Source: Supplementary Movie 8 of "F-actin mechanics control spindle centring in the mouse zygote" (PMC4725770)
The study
The authors use in vitro fertilised mouse embryos, live spinning disk imaging, drugs, expressed constructs and mechanical measurements to ask how the two pronuclei, and later the spindle, are positioned in the cell before the first division.

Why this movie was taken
It is one of several movies in which inert fluorescent latex beads, 0.1 µm in diameter, were injected into embryos to probe the cytoplasm at different stages. This is an untreated control embryo during late pronuclei migration, 10-12 h after the pronuclei formed. Beads are white; they label no cell structure, and the pronuclei are not marked. There is a single panel showing one Z-plane, so beads can leave or enter focus. The area outside a circle is black; whether the circle matches the embryo's edge is not stated. Frames are 556 ms apart, 400 frames, about 3.7 min in all. No clock or scale bar is printed.

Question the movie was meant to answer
How are small inert particles distributed in the cytoplasm at this stage, and how, if at all, do they move?

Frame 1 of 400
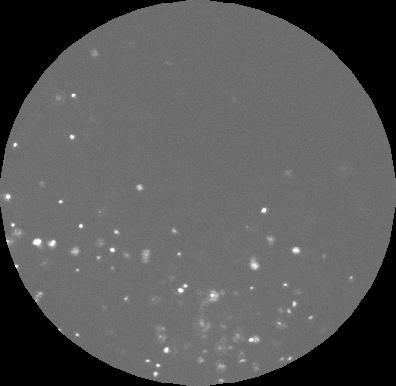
The mouse zygote is bringing its maternal and paternal pronuclei together near the cell centre before its first division. It does this without the centriole-based sperm aster many animals use. In other work, mouse zygotes hold a dense microtubule network with scattered acentriolar organising centres, and a cytoplasmic actin mesh. The vesicles that help agitate that mesh early are largely gone by late migration, when microtubules and dynein move the pronuclei (PMC7864974). A 0.1 µm bead has no motor or known cargo role, so it should report the medium around it: jiggling in place if caged by mesh or organelles, wandering if thermal or active forces shake it loose, drifting with its neighbours if the cytoplasm flows, or running straight if it sticks to transported cargo.

At this moment the cytoplasm holds its beads very unevenly. Most lie in one half of the plane, some as sharp single points and others as brighter clumps that probably hold several beads, while much of the opposite half is almost empty. That could reflect incomplete spreading from the injection site, or exclusion by large bodies such as the pronuclei, which injected beads should not enter; with the pronuclei unmarked, the frame cannot separate these. The blurred, ring-like spots are probably beads just out of focus. One frame says nothing yet about motion.

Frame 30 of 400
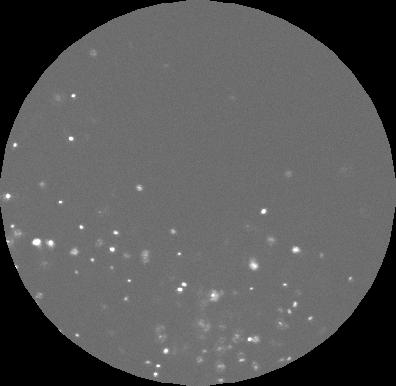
Over these 16 seconds the cytoplasm holds most of its beads almost in place. Singles and clumps alike shift by little more than a bead width at most, with no shared direction strong enough to suggest bulk flow. This fits beads confined by a crowded or meshed interior.

One bead behaves very differently. Starting as a blurred ring out of focus, it travels in a nearly straight line past stationary neighbours for about 7 seconds, sharpens as it enters the focal plane, then stops and holds its place. Flow should have carried its neighbours too, and diffusion rarely gives such an even, straight path. More likely it was pulled by a motor, perhaps by sticking to a vesicle or other cargo on a microtubule or actin track, then let go or stalled. If the circle is roughly embryo-sized, its speed was somewhat under 1 µm/s, plausible for motor transport.

Another small bead in the crowded flank never settles. It steps toward the periphery, drifts part of the way back, then steps out again, ending a little more than two bead widths from its start, while its neighbours hold. This back-and-forth looks like wandering in a softer or less crowded patch rather than transport. The uneven distribution persists.

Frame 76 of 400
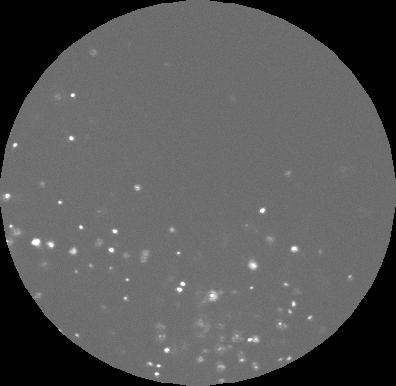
The late-stage cytoplasm continues to hold its beads in place, and over these 26 seconds no bead makes another long, straight run. Nearly all singles and clumps remain within about a bead width of their earlier positions. Two closely neighbouring beads shift briefly relative to each other but stay a pair, as expected if each jiggles in its own small pocket of crowded or meshed cytoplasm.

The small bead that wandered in the crowded flank remains the exception. It shifts about two bead widths toward the bead-rich periphery, mostly in the first half of the interval, then jiggles there. It moves far more slowly than the earlier runner, so loose surroundings or nudges from passing organelles are as likely as motor transport.

The longer interval qualifies my earlier "no shared direction": many mid-cell beads creep slightly the same way, while several near the bead-rich edge creep the opposite way. This could be very slow cytoplasmic shear, a slight turn combined with drift, or a small deformation of the embryo, but it is too weak to call streaming.

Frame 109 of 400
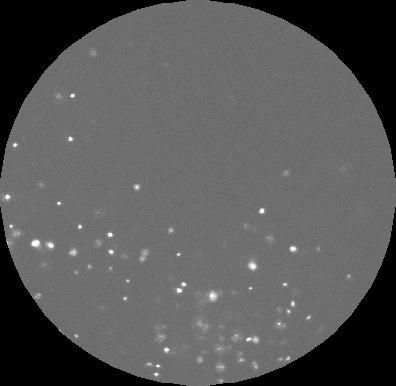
The cytoplasm goes on trapping most of its beads over these 18 seconds, and none repeats the early long run. Their stability while the pronuclei are migrating argues against vigorous streaming in this plane.

One bright bead in the bead-rich half does break away. It barely moves for about 12 seconds, then shifts more than a bead width in the last 6, while the beads around it hold nearly still. So local flow is an unlikely cause. A gap opening in the surrounding mesh, a passing organelle or a weak motor pull could each free it. The hop is too short to choose between them, but such stop-and-go motion fits a bead briefly escaping its cage.

Beads on the side opposite the early runner's area creep slightly inward, and others by less, while those near the sparse edge hardly move. The beads at the bead-rich periphery no longer creep the opposite way, which weakens my suggestion of steady shear; slight deformation or drift of the embryo remains possible.

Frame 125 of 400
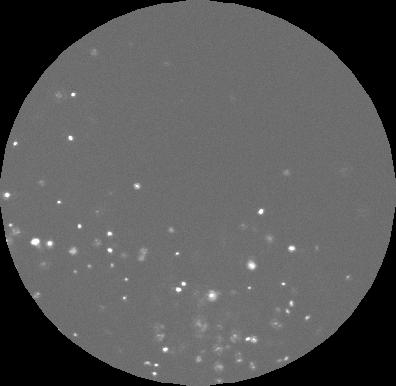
The cytoplasm still cages most of its beads over these 9 seconds, but two small neighbours in the crowded half show what a cage allows. One moves a couple of bead widths at most, mainly in the first 3 seconds, then stays near its new position. The other steps sideways at about the same time, pauses, then returns close to where it began. A return like this fits an elastic or confining surrounding better than directed transport, though a random wander could also do it. Beads close by hardly respond, so whatever nudged these two, perhaps a passing organelle or mesh rearrangement, acted locally.

One clump in the bead-rich half shifts slightly and blurs, probably moving out of the focal plane.

The remaining beads share a tiny, roughly rotational displacement: those along one flank move along the periphery, and those in the bead-rich area move the same way round. A slight turn of the whole embryo explains this more simply than internal shear, and it should be discounted when reading individual bead motion.

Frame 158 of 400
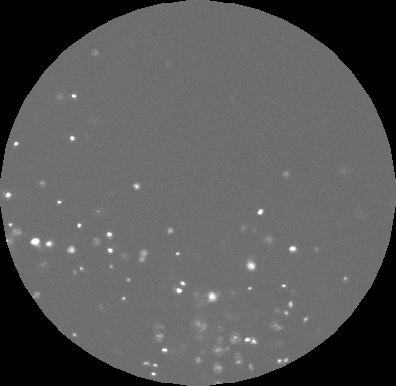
The cytoplasm still cages nearly all its beads over these 18 seconds, but the small bead in the crowded half that stepped sideways and came back earlier now slips free. It covers two to three bead widths toward a dim neighbour, mostly in the first 6 seconds, then lingers close beside it for most of the remainder. The neighbour hardly moves, so flow did not carry the bead. If the circle is roughly embryo-sized, its early speed was near 0.2-0.3 µm/s, slower than the first runner. A short motor pull, a push from a passing organelle, or a hop into the next pocket of mesh would all fit. This same bead has wandered since the start, so its patch of cytoplasm is probably looser than its neighbours' and lets it visit one pocket after another.

Near the bead-rich periphery, one bead sharpens while a clump fades, probably small movements through the focal plane.

The shared displacement again looks rotational: beads around the periphery mostly shift a few tenths of a bead width to a full width the same way round, while several nearer the middle hardly move. This supports a slight turn of the embryo over streaming, although slow rotation of the cytoplasm alone cannot be excluded.

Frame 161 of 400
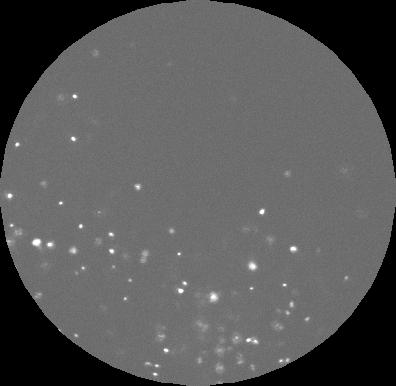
Nearly the whole bead population moves together over these 1.7 seconds. Most singles and clumps shift a third to a half of a bead width toward the same side, mainly in the last second, and keep their spacing. This time beads near the middle move too, so the shift is mostly translation. A slight turn is added, but in the opposite sense to the previous intervals: opposite flanks differ a little, and the far, bead-poor periphery moves least.

Such coherence is probably the whole embryo settling or being nudged, or the stage drifting, because cytoplasmic streaming would usually shear some neighbours past others. The abrupt reversal of the turn also suits a nudge better than a steady internal flow. Without a fixed mark in the embryo, a brief bulk movement of the cytoplasm cannot be ruled out. Against this common motion no bead clearly breaks away, so the local cages seem to be carried along intact. A spot at the circle's rim brightens slightly, probably a bead carried into view, which hints that the circle does not exactly follow the cell edge.

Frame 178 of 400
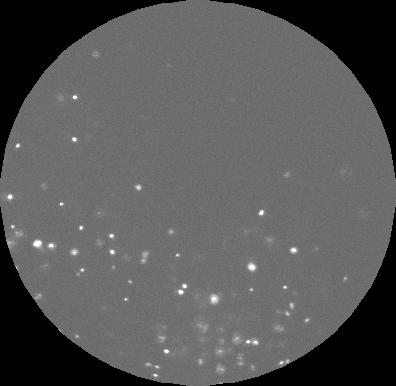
The cytoplasm keeps most of its beads caged over these 9 seconds while one pair close to mid-plane rearranges locally. The two bright beads hold their spacing for about 4 seconds. Then the one nearer the cell centre steps about a third of a bead width toward its partner, mostly within 2 seconds, and stays there. The partner follows only the slight motion common to its surroundings. This fits a bead shifting within its pocket after a small mesh rearrangement or a push from an organelle. Attraction between the beads or motor pulling is not needed to explain it, though neither can be excluded.

In the crowded flank, a small bead and its dim neighbour also draw closer, by about half a bead width. The whole population still creeps about a quarter of a bead width the same way, with little sign now of the earlier rotation. That favours drift or settling of the embryo over internal streaming. No bead makes a long run, so directed transport of these inert beads remains rare in this plane.

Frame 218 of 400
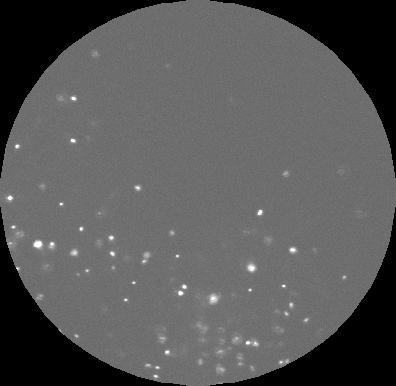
The cytoplasm still cages most of its beads over these 22 seconds, but two small ones in the crowded flank slip a bead width or slightly more away from the nearby periphery, at different times. One is the early runner, which has held its place since its run; it now creeps inward over the first 11 seconds or so, then lingers. The other, the wanderer, stays beside its dim neighbour for about 20 seconds, then moves off in the last 2. The dim neighbour and other nearby beads hardly follow, so a local flow is unlikely. These staggered, short steps again suggest brief releases from separate pockets, through mesh rearrangement or a push from an organelle, though a short motor pull remains possible. The wanderer's departure argues that it and its neighbour, which had drawn together earlier, were not stuck to each other.

The shared motion combines a slight turn, opposite in sense to the turns of about a minute earlier, with a small deformation: the two flanks draw about a third of a bead width closer together. A turn whose sense changes points to embryo movement more than steady streaming. The narrowing cannot come from turning or drift, so the cell or its interior is probably changing shape slightly, although a focus change could contribute.

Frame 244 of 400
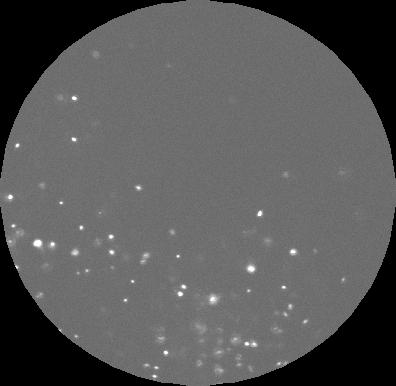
The cytoplasm keeps its beads caged over these 14 seconds, and nearly all the motion is one slow shared turn. Beads on one flank creep along the periphery, those on the opposite flank creep the other way, and those at the poles between them complete the circuit by up to about half a bead width. The least movement is near mid-cell, and the largest shifts tend to lie far from it. This is close to how a solid body turns, so whole-embryo rotation looks more likely than streaming, which would also need a return flow somewhere. Rotation of the cytoplasm within the cortex is still possible.

One small bead in the crowded half departs slightly from this, drifting a little toward mid-cell, then stepping back about half a bead width within some 3 seconds while its nearest neighbour barely moves. That fits motion inside a soft pocket, nudged thermally or by a passing organelle. A few beads dim in place, probably leaving focus. No bead makes a directed run.

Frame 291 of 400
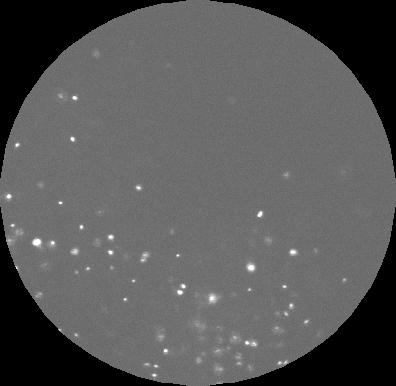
The cytoplasm still holds its beads almost in place over these 26 seconds, and no bead makes a directed run. The shared motion, however, no longer fits a simple turn. Beads on the crowded flank edge outward and those on the opposite flank edge outward the other way, while many at the bead-rich pole shift toward mid-cell, all by only a tenth to half a bead width. Rigid rotation or drift would not spread the flanks apart, so the cell or its interior is probably deforming slightly. Because the flanks drew together earlier, this looks like a partial recovery of that narrowing. A slight turn is superimposed, and a small focus change may contribute.

In the crowded flank, two small neighbours separate by a little over half a bead width, mainly because the dimmer one moves toward the periphery beyond the local drift. Neighbouring cages therefore remain mechanically independent at short range, whether loosened by mesh rearrangement, organelle nudges or thermal motion. A blurred spot near the upper periphery sharpens and a mid-cell spot dims, probably small movements through focus.

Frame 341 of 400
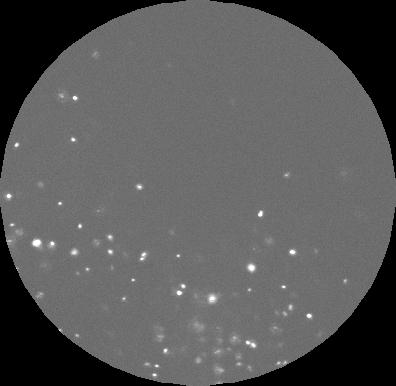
The cytoplasm still cages nearly all its beads over these 28 seconds, but one bead near the bead-rich periphery is released abruptly. It lingers as a dim, slightly elongated spot for about 18 seconds. Within the next 5 it moves about three bead widths toward mid-cell, passing through intermediate positions and becoming much brighter, so this is one bead moving rather than one leaving focus as another enters. If the circle is roughly embryo-sized, that is about 1.5 µm at 0.3-0.4 µm/s. It then begins to ease back slightly toward where it came from. Brightening suggests that it also moved through the focal plane, so the true step may be longer. Neighbours shift by only a fraction of a bead width, which argues against flow. A short motor pull, a push from a passing organelle or a sudden opening in the mesh would all fit; the start of a recoil suggests that its surroundings are partly elastic.

The flanks' earlier outward spread does not continue: several beads on one flank now edge slightly inward, and others barely move.

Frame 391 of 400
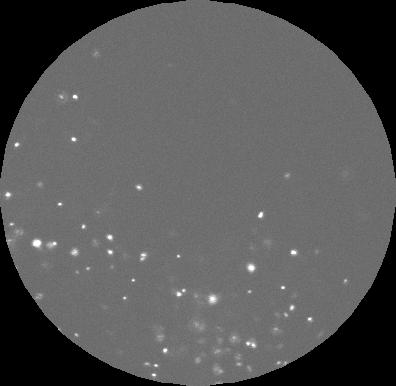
The cytoplasm still cages most of its beads over these 28 seconds, but a few shift in short, unsynchronised steps. On the crowded flank, a single bead moves a little over a bead width toward mid-cell within some 2 seconds early on, then holds. Near the opposite flank, the bead that was released abruptly a little earlier slides back toward the periphery by about a bead width over the first 11 seconds, then stops short of its old place. Such partial recoil suggests surroundings that are elastic but have also yielded. In a close pair in the bead-rich half, the bead nearer mid-cell keeps its place, dims over the last 8 seconds or so, and in the final 3 steps more than a bead width around its partner, which hardly moves. Next to the brightest clump, another spot resolves into a sharp bead and a blurred one.

These different directions and times argue against flow and for local release or relaxation, by mesh rearrangement, organelle nudges or brief motor pulls. The beads otherwise share a slight turn of about a quarter bead width, again consistent with embryo rotation. The first long run remains exceptional, and the bead-poor half has not filled, as expected if beads rarely travel far.

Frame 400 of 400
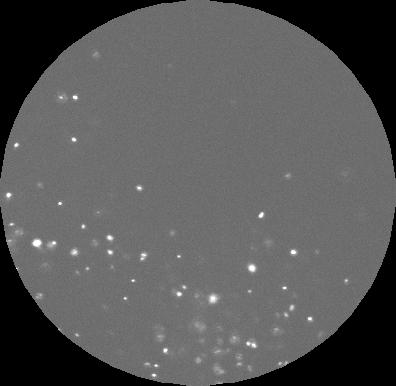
The cytoplasm still cages most of its beads over these last 5 seconds, while the bead that stepped around its partner in the bead-rich half goes back. It moves a little over a bead width toward mid-cell, gradually rather than in one jump, and ends close to the place it held before the sidestep; its partner stays put. The pair has not parted. An excursion and return within about 8 seconds fits a bead moving inside a soft or elastic pocket better than an escape, though a random wander could also do it. A blurred spot near mid-cell brightens in place, probably a bead rising toward focus.

The remaining beads share a drift of at most a quarter bead width. Overall, inert particles in this plane are unevenly spread and mostly confined, with occasional short local hops, one long run and no sustained streaming. Whether actin mesh, organelle crowding or both form the cages cannot be read from an untreated embryo; disrupting actin or myosin would test it.

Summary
The late zygote keeps its interior mechanically stable while its pronuclei migrate. Its cytoplasm held nearly all the injected beads in place for the whole 222 s. A free 0.1 µm sphere in water would cross tens of micrometres in that time, so crowding, mesh, or binding to larger structures must restrain these beads. Once shared motion is removed, a typical bead moved only about 0.1 µm in 10 s, if the circle is about 75 µm across like another embryo in this study. The cytoplasm also released some beads locally. One ran nearly straight past stationary neighbours for about 7 s within the first 10 s, then stopped, probably after motor transport. Others made short, unsynchronised hops, at about 54-60, 70-75 and 181-185 s among other times, which suits brief cage opening, organelle nudges or weak pulls. Some came back: the bead released at 181-185 s slid part of the way home, and one of a close pair stepped around its partner and returned by the last frame. The beads also shared small movements: a brief shift at 88-89 s; slight turns whose sense changed (one way at 60-88 s, the other way at 88-121 s, then back at 121-135 s); and a narrowing between the flanks, mainly at 89-121 s, of about 1% of the cell's width, partly undone at 135-161 s. These suggest drift, rotation and slight deformation of the embryo more than streaming.

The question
The movie answers it partly. In this plane the beads are unevenly spread, crowded in one half and sparse in the other, and frames 1, 109, 178, 291 and 400 show almost the same map. Motion is mainly confinement, with occasional hops (frames 98-109, 126-138, 325-333), one long run (frames 4-17) and no sustained streaming. In the study's early-migration control, the same measurement gives movement nearly three times larger over 10-30 s, and the bead map rearranges within a minute; in its mitosis control, beads move about as little as here. So the cytoplasm seems to quieten between early and late migration, although each stage is one embryo. The movie does not show why one half is empty: poor spreading after injection and exclusion by unmarked pronuclei both remain possible. Nor does it identify the cages, separate them from very high viscosity (though hops and recoil favour cages), or exclude movement out of plane.

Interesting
First, the early runner suggests that an inert bead can ride directed transport, perhaps stuck to cargo. I am moderately confident of directed motion, but not of the motor. Other work finds Rab11a vesicles largely depleted by late migration, when microtubules and dynein move the pronuclei (PMC7864974), so a microtubule track deserves testing first. Imaging beads with labelled vesicles, microtubules and actin, then depolymerising each filament, would do it.

Second, one small bead in the crowded flank is far more mobile than its neighbours. It wandered for the first 75 s, about 3 µm toward the periphery overall, settled beside a dim neighbour until about 120 s, hopped away, then stayed nearly still. Its patch of cytoplasm may be looser, with pockets that connect, or this bead may be smaller or less sticky than the clumps. I am confident of the movement and fairly confident of its identity throughout. Faster 3D tracking with beads of several sizes and surface coatings would help.

Third, the flanks' narrowing and partial recovery could reflect a weak cortical contraction and relaxation. It is not equal in all directions, so simple magnification change does not explain it, but my confidence is low because a focus change or tilt could mimic it. Membrane and cortical actin markers, with myosin inhibition, would test it.

